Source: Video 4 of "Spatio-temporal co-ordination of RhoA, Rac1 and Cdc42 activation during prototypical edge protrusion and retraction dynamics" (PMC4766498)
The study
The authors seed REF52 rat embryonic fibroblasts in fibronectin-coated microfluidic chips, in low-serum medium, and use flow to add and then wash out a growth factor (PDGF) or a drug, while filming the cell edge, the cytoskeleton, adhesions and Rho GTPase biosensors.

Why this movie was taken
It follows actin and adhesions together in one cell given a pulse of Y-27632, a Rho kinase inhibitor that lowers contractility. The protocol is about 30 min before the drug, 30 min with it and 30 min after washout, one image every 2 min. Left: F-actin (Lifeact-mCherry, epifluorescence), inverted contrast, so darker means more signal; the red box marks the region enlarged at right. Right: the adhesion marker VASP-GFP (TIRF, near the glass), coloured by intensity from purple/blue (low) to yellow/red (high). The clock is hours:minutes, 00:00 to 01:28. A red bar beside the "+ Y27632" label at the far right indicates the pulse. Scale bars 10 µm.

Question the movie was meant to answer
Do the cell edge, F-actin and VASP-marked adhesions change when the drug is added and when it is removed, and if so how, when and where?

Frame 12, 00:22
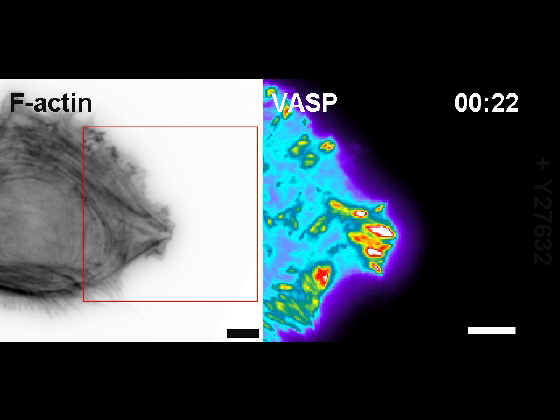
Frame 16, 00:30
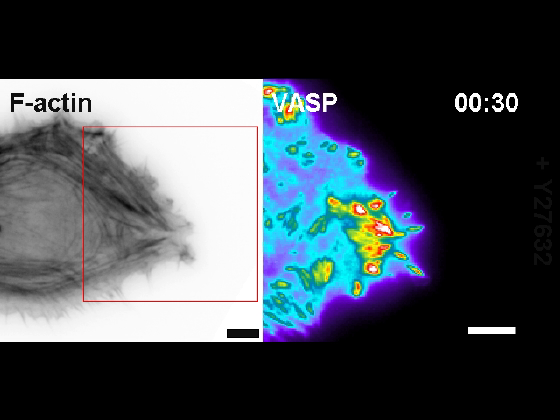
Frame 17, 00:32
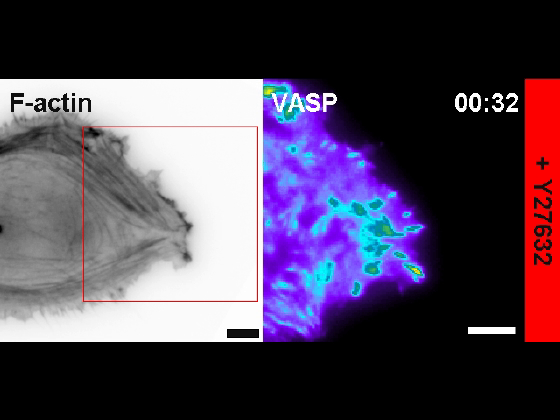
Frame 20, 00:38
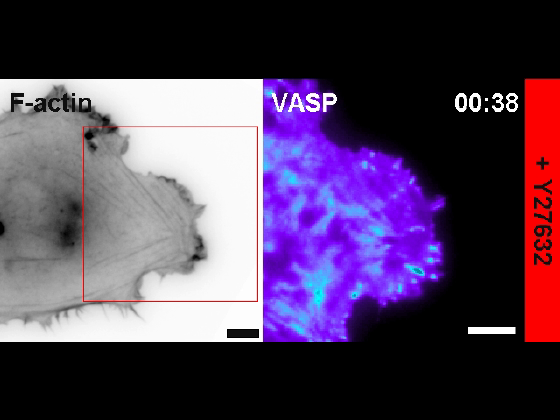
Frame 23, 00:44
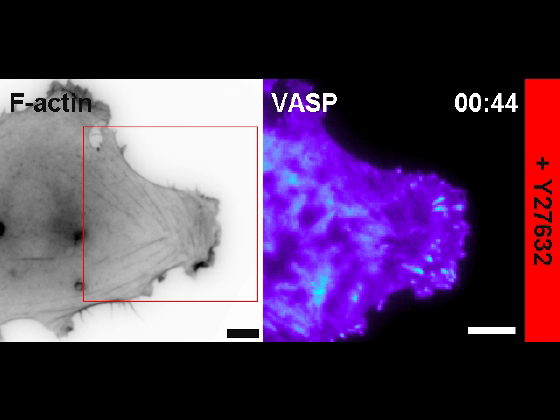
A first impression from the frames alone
Old adhesion sites persist as faint VASP ghosts and one appears to relight as the brightest final anchor. Seen: after the saturated pre-drug adhesions collapse at 00:32-00:34, soft low-contrast VASP patches remain at about their former positions. The lower patch can be followed through the drug. It sharpens by 01:08-01:14, is bright at 01:18-01:20 and holds the brightest tip-region VASP at 01:28, displaced only a few micrometres or less rearward. Inference: the sites may retain integrin-talin-paxillin scaffolds, altered fibronectin or close membrane contact, so contractility would recover onto a remembered layout. The notes stress that the arrangement is new; individual anchor sites may nevertheless be reused. Alternative: the patches mark close contact or thickness, and reuse is coincidental in a crowded region.

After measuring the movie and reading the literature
One old adhesion relights after drug washout
In one filmed cell, an adhesion that faded under a relaxing drug stayed in place as a faint patch and brightened again after washout, but old adhesion sites as a group were not reused more than other patches, and the source paper already says adhesions re-form from small remnants.

Fibroblasts grip the substrate through focal adhesions, which need myosin pulling to stay large. Here a 30-minute pulse of the Rho kinase inhibitor Y-27632 removes the pull and then returns it. The first reader suggested that old adhesions survive as ghosts and that one relights as the final anchor.

The test that the wider idea needs came out against it. Faint patches marking former adhesions became strong after washout no more often than patches elsewhere: 1 of 11 against 1 of 40, although such small numbers could hide a modest effect. In the last frame, overlap with the old layout is at or below chance, and none of the 11-12 strongest peaks within the shared footprint sits on an old site. An early overlap at 01:12, 11 of 25 peaks, depends on a loose detection cut-off and shrinks to 4 of 25 or 2 of 8 with stricter ones.

One site in this one cell does behave as described. The lower member of the cluster can be followed in every frame from 00:22 to 01:28, in both time directions. It fades to slightly under twice its surroundings, moves 0.5 um during the drug without losing contrast, sharpens from about 01:08, then brightens while sliding 2.6 um rearward. Of eight strong adhesions at 01:16, only two had such continuity, and the second, a peripheral adhesion made as the drug arrived, moved several micrometres. The site ends brightest by a narrow margin, about 17 um behind the final tip, so 'final anchor' is not shown.

The likely account for this site is a remnant that loses most VASP, stays attached and regrows under restored tension. That sequence is seen. Its cause is untested, because only VASP was imaged, and close membrane contact may explain most other soft patches. Published work makes a scaffold plausible, since VASP leaves before paxillin, talin and kindlin-2 under this drug. But the paper's paxillin strip, with PDGF added, shows little left of interior adhesions, and its summary scheme draws only small edge complexes in the drug.

The source paper states the core result for this movie: adhesions dissolve to small remnants and re-form 'from the remnant adhesion templates' (Fig. 2C,D). The nearest other paper, PMC5795008, tracked single adhesions through two inhibitor cycles and saw partial disassembly and reassembly. What remains new is one VASP trace and a negative group test. No other supplied movie can test repetition, so interest is low.

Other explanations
1. The ghosts are close membrane contact or cytosolic VASP, and reuse is coincidental in a crowded region. For: ex-adhesion patches relight no more than others; soft patches fill the interior; site and interior dim together at drug addition (interior 28 to 14). Against, for the lower site only: contrast continuous, sharpening in place, regrowth. About 25% for that site; leading account for most other patches.
2. Focus or exposure change at medium exchange. For: whole-field jumps at f17 and f31. Against: laser autofocus, sharp peripheral adhesions at f17-20, and the site's rise at f34-40 while interior falls (20 to 17). May add to the dimming. About 5% as full explanation.
3. Tracker locking onto texture: 18 of 600 random starts, all converging on the same two sites. Under 5%.
4. Altered fibronectin at the old site: untested.

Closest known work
Nearest: PMC5795008 (opened, passages): two Y-27632/washout cycles, single adhesions tracked for zyxin, FAK, vinculin, paxillin. Most fell below detection; others disassembled partly and spanned the experiment; adhesions reassembled after washout; memory of past perturbation discussed. Same behaviour with other markers.
PMC4766498 (source, opened): same movie and claim, without tracking or chance test.
PMC3767655 (opened, passages): VASP/zyxin leave first; ILK, kindlin-2, paxillin remain in central adhesions. No washout passage found.
PMC3726642 (opened, passages): adhesions reduced to puncta near the edge at 10 uM; no washout passage found.
PMC6639384 (abstract only): about 40% of paxillin and vinculin stable for over half an hour; VASP mostly transient.
Left as new: only a VASP time course at one site, plus a negative group test.

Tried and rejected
General reuse of old sites: rejected as unsupported. My first reading, that early reuse is real and later lost, is withdrawn as a firm claim because it depends on the loose cut-off. Upper ghosts at y 148-172: tracks wander and merge, so no one-to-one reuse. Strong f38 peaks such as (112,233), (115,221), (150,170): contrast fell to zero or below in the drug, so no traceable ancestor. F-actin at the site: darker than surroundings before the drug (115 vs 139 at f16), none in it (188 vs 187 at f30), slightly darker at f38-40 (154 vs 165), lighter at f44 (165 vs 158); epifluorescence, so only a hint. Drift and tracker artefact: too small. S3 as control: tracks hop between neighbours, uninformative.

